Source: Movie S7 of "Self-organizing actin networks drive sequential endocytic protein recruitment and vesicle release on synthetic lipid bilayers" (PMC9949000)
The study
The authors coat microbeads with a fluid synthetic lipid bilayer, attach purified yeast WASP (Las17, an activator of Arp2/3-mediated actin assembly), and add cytoplasmic extract of budding yeast, to ask what endocytic proteins and actin do on a membrane outside the cell.

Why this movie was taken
It is one of several time-lapse examples made with beads of different sizes; if it is S7, the bead is 5 µm in diameter. There are no living cells. Cyan is lipid (Atto647-DOPE in the bilayer); green is Bzz1-GFP, a WASP-binding endocytic protein; magenta is Sac6-RFP, yeast fimbrin, which binds actin filaments. Bzz1 and Sac6 come from the extract. Single panel: a 3D rendering of part of a spinning-disc confocal stack. The white circle marks the region followed by manual tracking and the white line its path; both are added. The printed clock (min:sec) gives time since extract was added; about 79 s between time points if S7. Scale bars probably 5 µm.

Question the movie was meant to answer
What happens over time to the lipid, Bzz1 and Sac6 signals at the marked region of the bead, and how are they related in time and place?

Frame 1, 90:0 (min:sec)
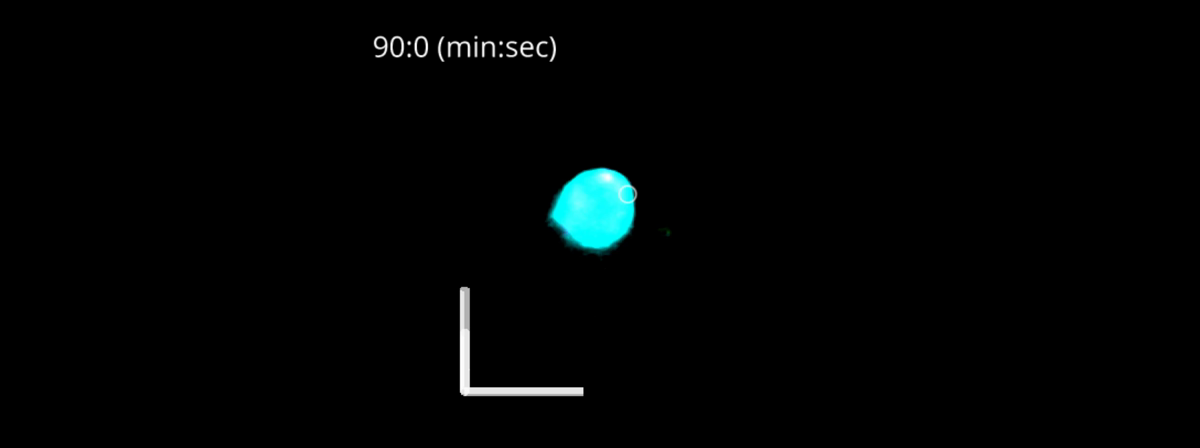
This is a cell-free version of the endocytic membrane: a fluid lipid bilayer on a microbead, carrying the yeast WASP Las17 and bathed in yeast cytoplasmic extract. In yeast cells, Las17 gathers at endocytic sites and activates Arp2/3, which nucleates branched actin. Fimbrin (Sac6) crosslinks and stiffens the network so that it can deform the membrane against turgor [PMC6834286]. Bzz1, an F-BAR and SH3 protein, binds membrane and the Las17 complex [PMC10011730]. With no cell wall, turgor or living cell here, the experiment asks what these proteins and actin can do to a membrane by themselves, and whether lipid, Bzz1 and Sac6 change together at one place.

Ninety minutes after extract was added, actin is already assembling on the bilayer. Sac6 forms one bright patch near the bead's edge, about a micrometre from the marked region, with weaker signal over much of the bead. It is the pale spot where Sac6 overlaps the strong lipid signal. The marked region itself has almost no Sac6 and no membrane projection, and lipid covers the whole rendered surface. The blunt corner and ragged fringe on the far side may be loose membrane or an effect of partial rendering. Bzz1 shows only as a faint speck off the bead, but saturated lipid could hide it on the bilayer: in a companion movie without labelled lipid, Bzz1 coats the whole bead at 80 min, before Sac6 patches spread. Its absence here is therefore not evidence that it is missing.

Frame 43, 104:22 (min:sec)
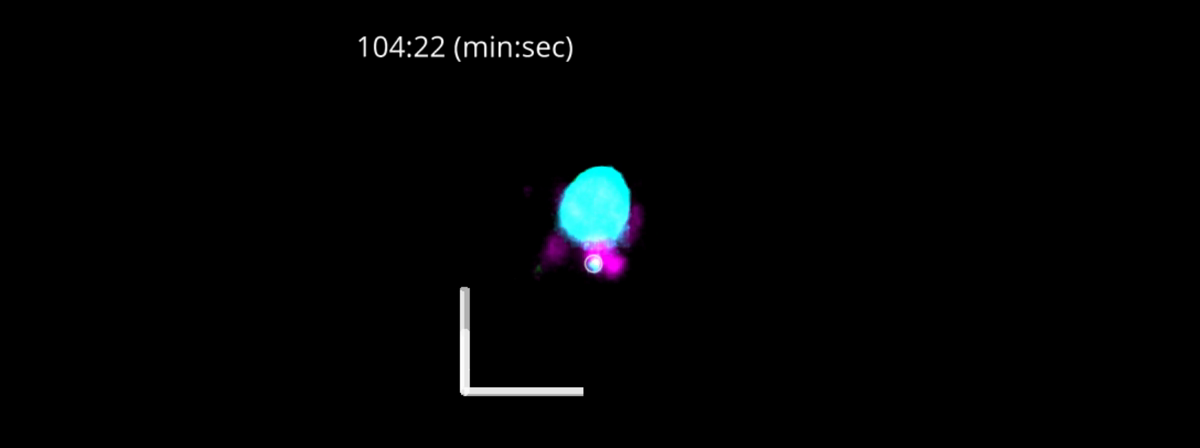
The actin network at the marked site builds up first, and membrane then leaves the bead there. The Sac6 patch already present on the bilayer spreads along it and reaches the marked site by about 92 to 94 min, while fainter patches emerge around the edge. Lipid first bulges out beside this Sac6 at about 98 min, and small lipid spots extend into a bright Sac6 clump by 99 min. By 102 min a compact lipid spot sits at the bead's margin, and by 104 min it lies outside it with strong Sac6 beside it and in the gap, where only faint lipid remains. Branched actin nucleated by Las17 and crosslinked by fimbrin is probably pushing or pulling membrane outward. A thin neck could still connect it, so scission is not shown.

From about 96 to 104 min the site sweeps a little over 110 degrees around the bead, and the main Sac6 patches move the same way, which suggests that the bead turns as actin becomes uneven. Drift or flow could also turn it.

Bzz1 appears on the bead for the first time at 95 to 96 min, as a thin arc on the bilayer between two Sac6 patches and well away from the marked site. It is gone by 97 min, so whether it was brief recruitment or passing material is unclear. Bzz1 at the lipid spot is unresolved, because lipid plus Sac6 alone would render white.

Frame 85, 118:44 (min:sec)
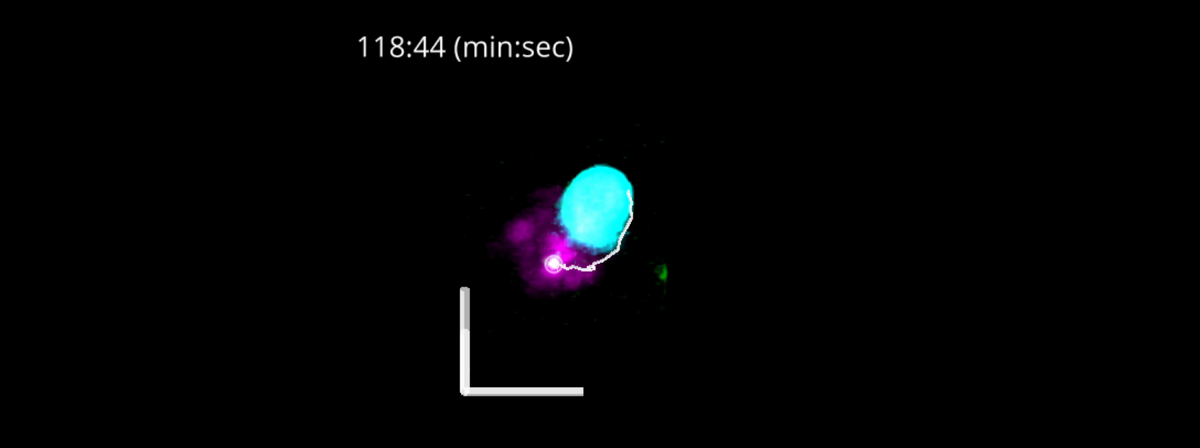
The actin networks merge into one broad mass on the marked side of the bead, and the displaced lipid stays within it. Sac6 signal outside the bead rises until about 111 min and then nearly levels while the network spreads. The lipid moves outward quickly until about 105 min, then slowly, gaining about 0.6 micrometres from the bead's centre over the whole interval if the bars are 5 µm. At 107 min it is lipid-dominated, with the densest Sac6 between it and the bead. Assembly at the Las17-bearing surface could therefore be pushing it from behind. Later, Sac6 surrounds it and the spot turns white.

Sac6 does not hide lipid in this rendering, and from about 105 min lipid signal drops nearly to background somewhere in the gap. A faint lipid extension from the spot reaches toward the bead at 108 to 110 min but is not continuous afterwards. This favours separation, although a tether below detection would also fit. A second, distinct lipid speck appears nearer the bead by 111 min and then moves with the marked spot, so the network probably carries more than one piece of membrane.

Turning slows to about 35 degrees in 14 min as actin becomes one-sided. A thin Bzz1 arc shows again on the bilayer at 112 min, far from the lipid spot, besides specks off the bead. At 116 to 117 min a loose lipid cluster lies beside the opposite flank at one time point only. Free lipid can therefore drift past, whereas the marked spot can be followed back to the bilayer.

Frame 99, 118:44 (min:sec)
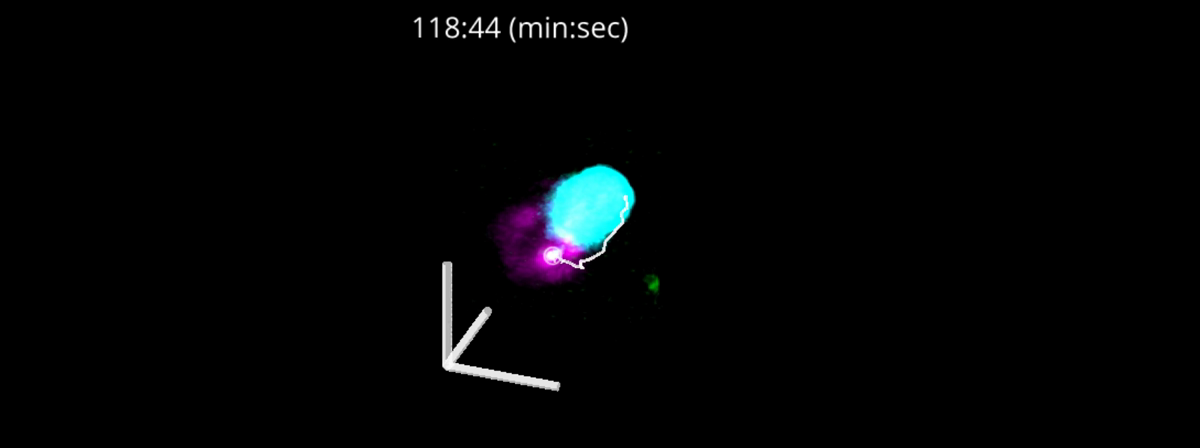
The system does not advance here: the clock stays at 118:44 while the viewpoint turns around the same volume, so none of the shifts are actin growth or membrane movement. The new angles do clarify the arrangement. The displaced lipid keeps its strong overlap with Sac6 and remains a compact spot within the fimbrin-bound network, which still lies mainly to one side of the bead, so this lipid is probably embedded in the actin rather than merely lined up with it.

The gap between spot and bead looks narrower from the new angle but stays filled with Sac6. Projection can shorten a real separation but not create one, so the gap itself is real, although its growth over time may still have been exaggerated. A pale zone appears at the bead margin facing the spot, where lipid and Sac6 overlap along the line of sight; it could hide a thin tether, so scission remains unproven. The distinct Bzz1 speck remains well away from the bead and network.

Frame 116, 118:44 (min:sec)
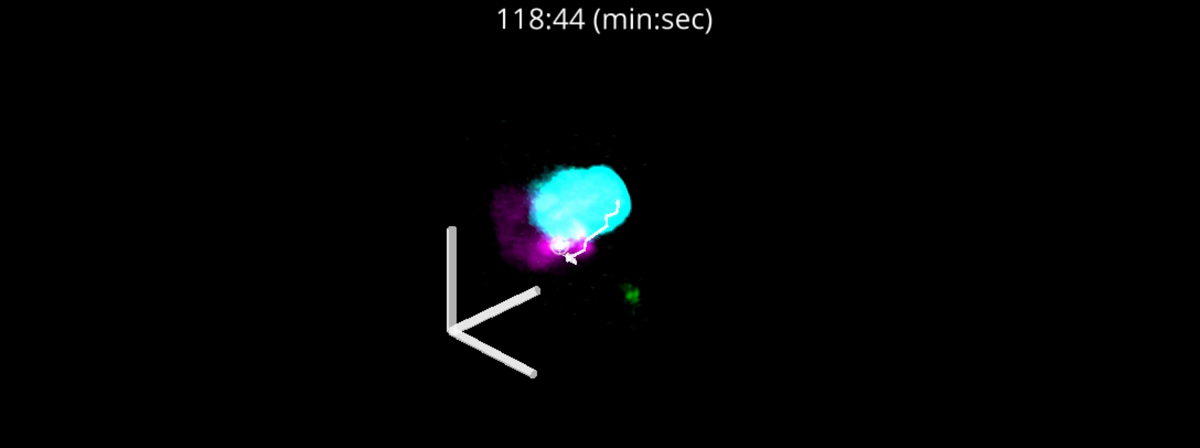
The system is still held at 118:44, and only the viewpoint turns, so the shrinking gap between the displaced lipid and the bead is foreshortening, not membrane being drawn back. The last part of the tracked path also folds up in this view, so the site's late movement ran largely along the present line of sight.

The fimbrin-bound network now appears as a partial shell along one side of the bead. Sac6 is densest around the lipid spot and the nearby bead margin, and fainter farther out. This would fit fresh actin assembling at the Las17-bearing membrane while older network is pushed outward and thins, though a single time point cannot show turnover. The lipid and Sac6 overlap stays compact through the turn, further supporting embedded membrane. The pale zone at the bead margin now nearly meets the spot, so a tether remains possible and scission unproven. The Bzz1 speck stays apart, leaving Bzz1 at the site unresolved.

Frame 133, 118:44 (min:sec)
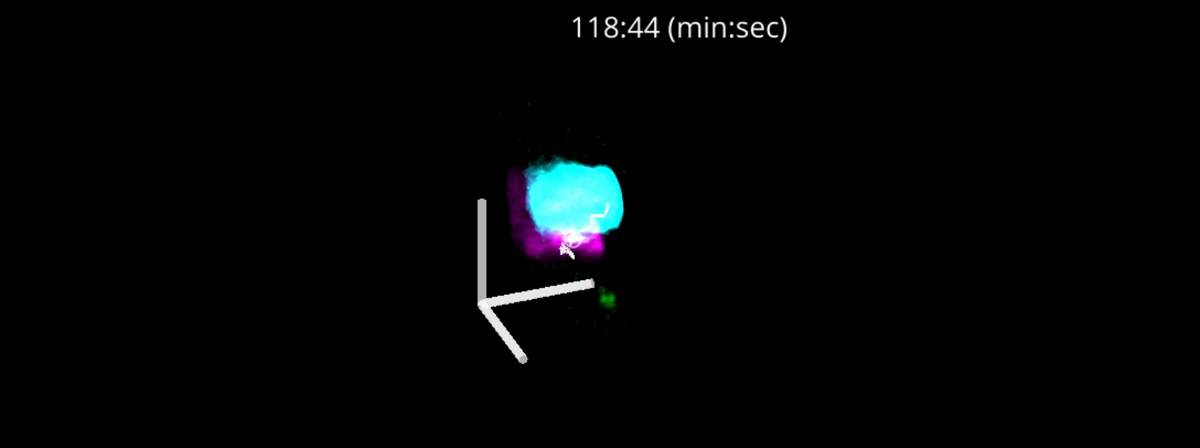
The system is still held at 118:44 and only the viewpoint turns. The displaced lipid now appears to meet the pale zone at the bead margin, but this is projection, since earlier angles showed a Sac6-filled gap; it is neither retraction nor evidence for a tether.

The turn does reveal more of how the actin is organised. A dense Sac6 clump stands out to one side of the lipid spot, roughly a micrometre away in this view if the bars are 5 µm, with little visible lipid in it. Sac6 is therefore dense in more than one place, and dense fimbrin-bound actin does not always hold detectable displaced membrane. Probably several assembly sites fed this network, and membrane was drawn out only where its attachment to actin and local forces allowed. The fainter Sac6 shell narrows to a strip, partly behind the bead, as expected for a layer seen closer to edge-on. Distinct Bzz1 remains only in the detached speck.

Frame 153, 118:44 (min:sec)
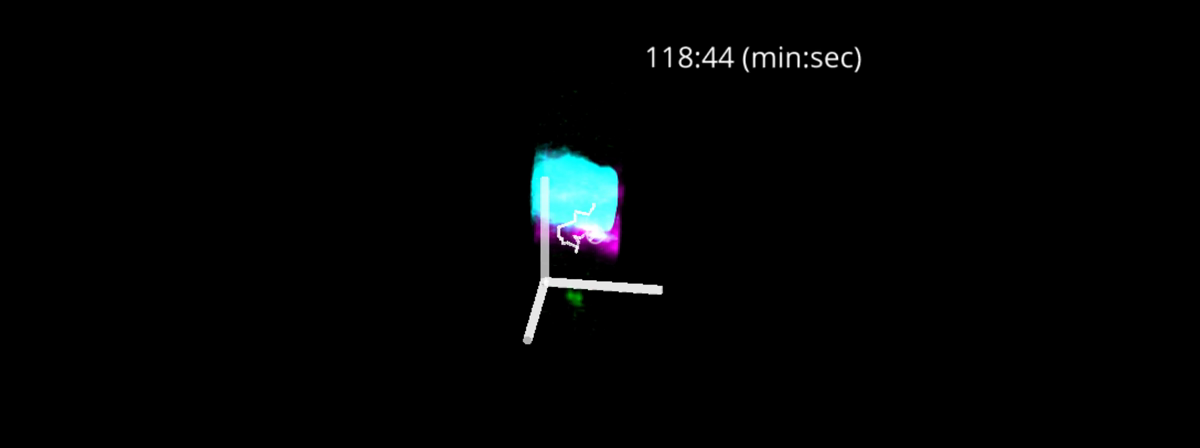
The system is still held at 118:44 and only the viewpoint turns, so the actin and membrane have not moved. The fainter Sac6 shell slips behind the bead and just reappears along its opposite edge, confirming that this fimbrin-bound layer lies on the bead's far side in this view, while the denser network stays beside the marked site.

Near edge-on, lipid and Sac6 end along the same straight sides, probably where the partial stack was cut. The dense Sac6 clump sits at one such boundary, so the network may continue beyond it. A pale streak also runs from the marked spot toward that clump, so my earlier reading of it as actin with little lipid is weaker: it may hold some displaced membrane, or the two may only overlap along the line of sight. The spot still merges with the bead margin here, leaving tether and scission unresolved. The Bzz1 speck keeps a clear gap from the network.

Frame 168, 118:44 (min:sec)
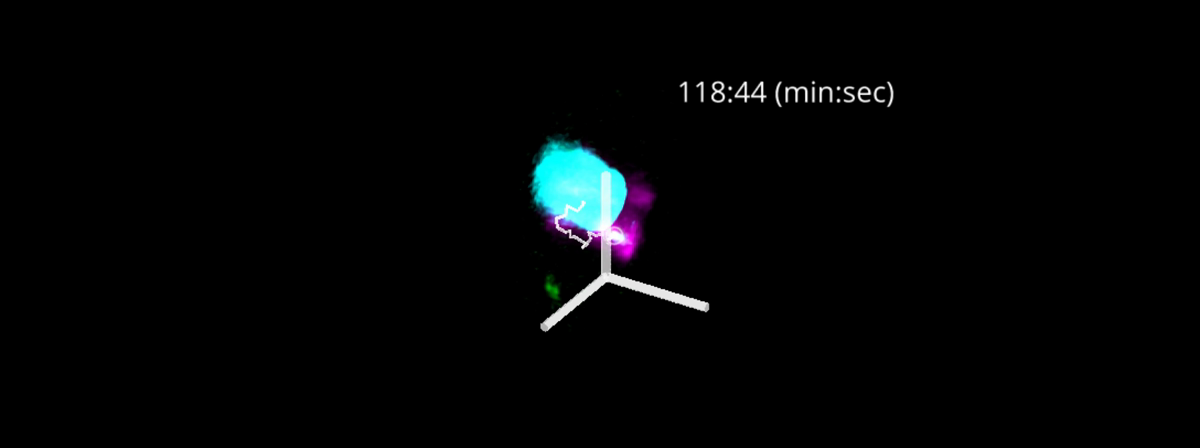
The system is still held at 118:44 and only the viewpoint turns, so the Sac6 that seems to swell out beside the bead is existing network coming into view, not new actin. The turn resolves this fimbrin-bound actin into a dense region around the marked spot and a fainter lobe farther along the bead, joined by weak Sac6. That uneven density fits several assembly sites whose networks merged, though one time point cannot separate this from local differences in crosslinking or thinning.

The displaced lipid keeps its strong overlap with Sac6 beside the bead margin. The pale streak toward the dense clump shortens but persists, and a faint lipid-like sliver also stays with the clump through the turn. This favours some membrane being carried into the actin there, as a fragment or a drawn-out extension, over chance alignment. A connection to the bead, and so scission, remains unresolved. The Bzz1 speck shifts relative to the bead but stays clear of it, as expected for a detached object.

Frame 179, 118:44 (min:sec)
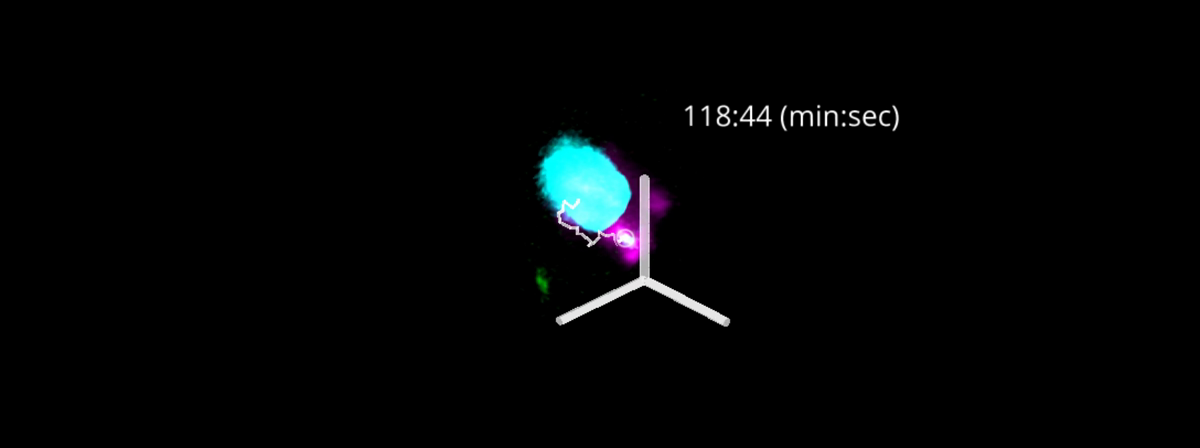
The system is still held at 118:44 and only the viewpoint turns, so the lipid spot is not moving away from the bead as it seems to. The turn reopens the gap between the displaced lipid and the bead margin, confirming that their contact in recent views was projection. Strong Sac6 fills this gap with no distinct lipid strand, so fimbrin-bound actin is what visibly bridges the spot and the bilayer. That fits network assembled at the Las17-bearing surface carrying membrane outward. Sac6 does not cover the lipid signal in this rendering, so a strand would show if it were bright enough; only a tether too dim or thin to be displayed could remain, and scission is still not proven.

The lipid spot stays compact and strongly overlapped by Sac6, with the dense clump just beyond it. The pale streak toward that clump is now mostly lost into the spot, and a scale bar hides where the sliver lay, so this view does not strengthen the case for membrane there. Bzz1 is still distinct only in the detached speck.

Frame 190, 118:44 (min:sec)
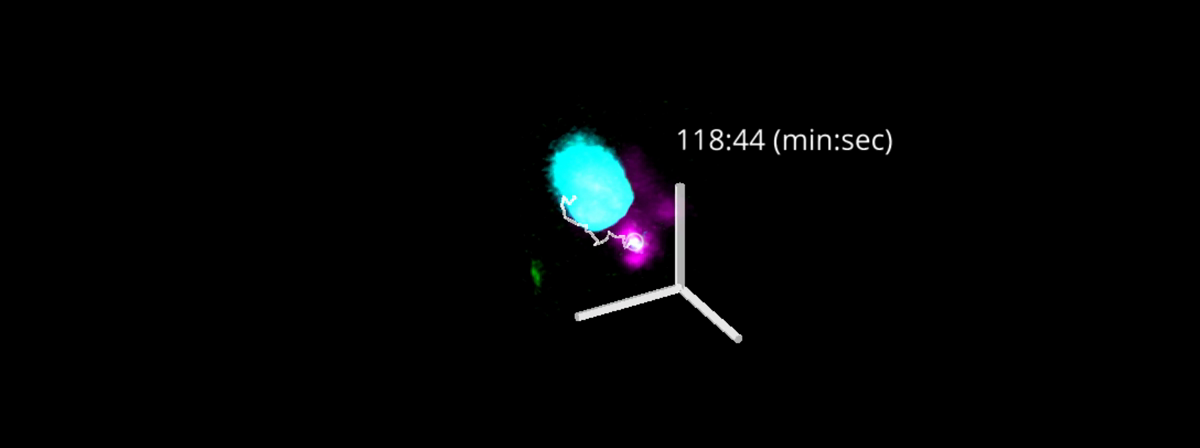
The system is still held at 118:44 and only the viewpoint turns, so the Sac6 region that broadens beside the bead is existing network coming into view. With the scale bar no longer across it, faint Sac6 runs continuously from the dense region around the lipid spot to the weaker lobe, which stands off the bead margin. This strengthens the reading of one connected, uneven network, plausibly several assembly sites merged and older actin pushed outward, although a single time point cannot show its age.

The displaced lipid stays compact and apart from the bead, with Sac6 filling the gap and no distinct lipid strand crossing it. A faint lipid-like sliver is visible again on the spot's outer side, which modestly supports a little membrane being carried farther into the actin. The dense clump beyond the spot otherwise shows little lipid. A hidden tether, and so scission, remains unresolved, and Bzz1 is distinct only in the detached speck.

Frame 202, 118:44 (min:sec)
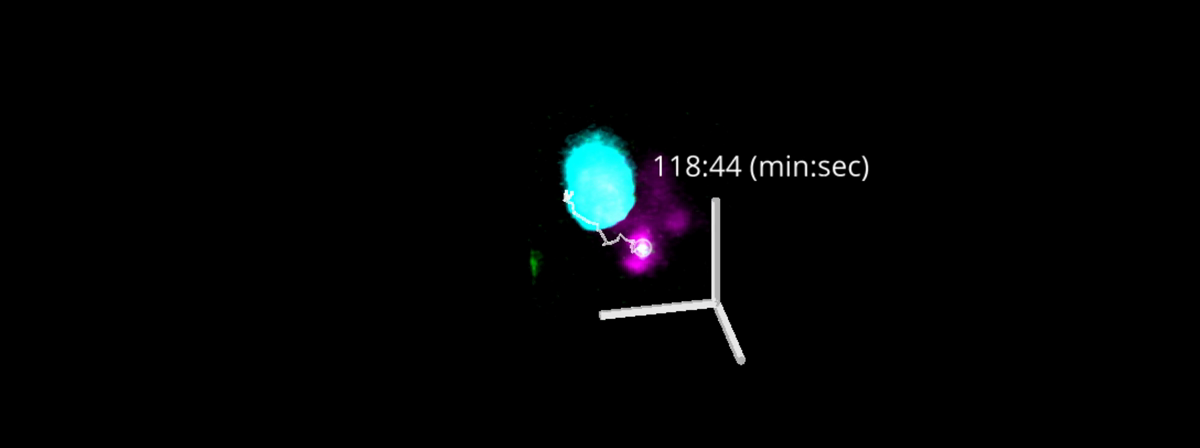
The system is still held at 118:44 and only the viewpoint turns, so the widening distance between the displaced lipid and the bead is existing separation seen more fully. The lipid spot now lies more than a micrometre from the bead margin, if the bars are 5 µm. Because projection can only shorten a gap, this is a rough minimum, which makes a shallow bulge of the bilayer unlikely. A long thin tether or a detached fragment both still fit. Sac6 fills the gap without a distinct lipid strand, so fimbrin-bound actin remains the only visible bridge, and scission is unproven.

The weaker Sac6 lobe now stands out as a rounded patch, off the bead and joined to the rest by faint Sac6. It shows no detectable lipid, again suggesting that network can build up without carrying visible membrane. The dense clump separates sideways from the spot, and the lipid-like sliver is no longer distinct, so membrane there remains doubtful. Bzz1 is still clear only in the detached speck.

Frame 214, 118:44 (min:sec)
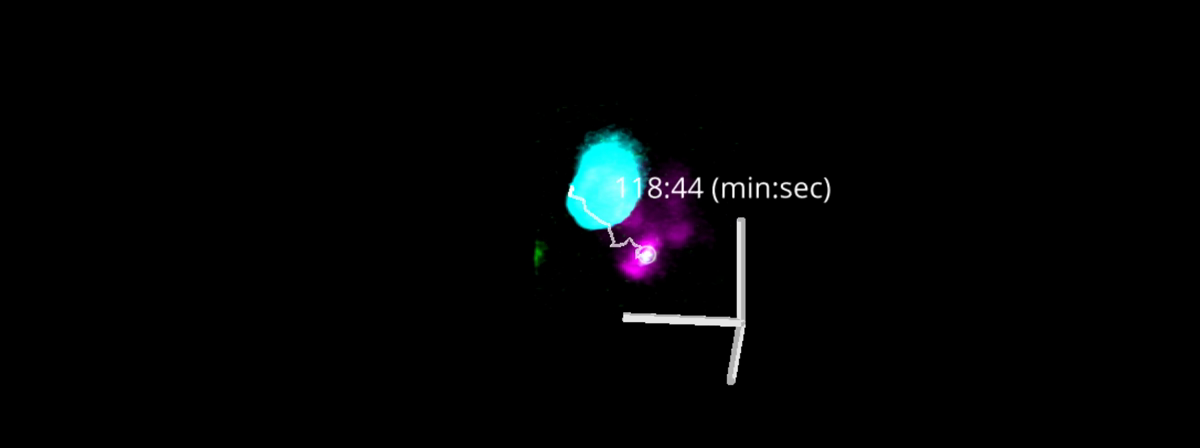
The system is still held at 118:44 and only the viewpoint turns, so the Sac6 patch that emerges against the bead margin is existing network uncovered from the bead's lipid signal, not new assembly. It matters because it shows fimbrin-bound actin close to the bilayer as well as farther out, with faint Sac6 joining it to the weaker lobe. This fits a network still anchored to, and perhaps still growing from, the Las17-bearing membrane, although contact is not resolved and growth cannot be read from one time point.

The weaker lobe now spreads into a broader, uneven band, so its rounded shape in my last note was partly due to the viewing angle. The displaced lipid stays compact, clear of the bead and overlapped by Sac6, with the dense, lipid-poor clump beside it. No lipid strand crosses the gap, so a fine tether or a detached fragment both remain possible. The Bzz1 speck has a straight outer edge, probably where the stack ends, so it may belong to something outside the rendered volume.

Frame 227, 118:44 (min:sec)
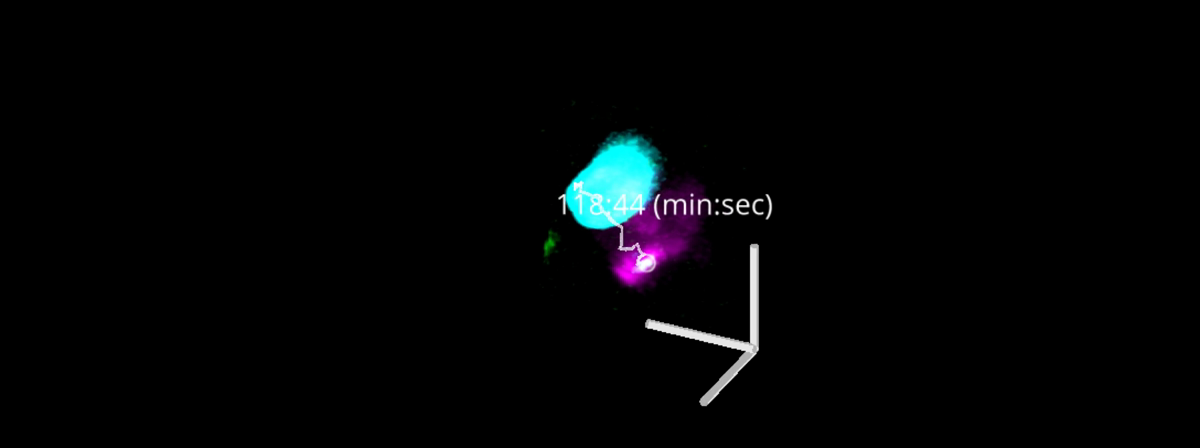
The system is still held at 118:44 and only the viewpoint turns, so the bead's broadening and the Bzz1 speck's approach to it are projection, not membrane growth or protein recruitment. The displaced lipid remains well over a micrometre from the bilayer, if the bars are 5 µm. Sac6 still spans the gap and no distinct lipid strand crosses it, so fimbrin-bound actin remains the only visible bridge and scission is still undecided.

The dense Sac6 clump now separates more clearly from the lipid spot, while a short pale extension points from the spot toward it. The extension's return modestly favours a little membrane drawn into this actin, although overlapping signal could look the same. Most of the clump still shows no distinct lipid. The weaker Sac6 patches blend into a diffuse band between the bead and spot, consistent with one uneven network. The speck's straight edge becomes irregular, as a cut stack face would when seen obliquely. Bzz1 at the spot remains unresolved.

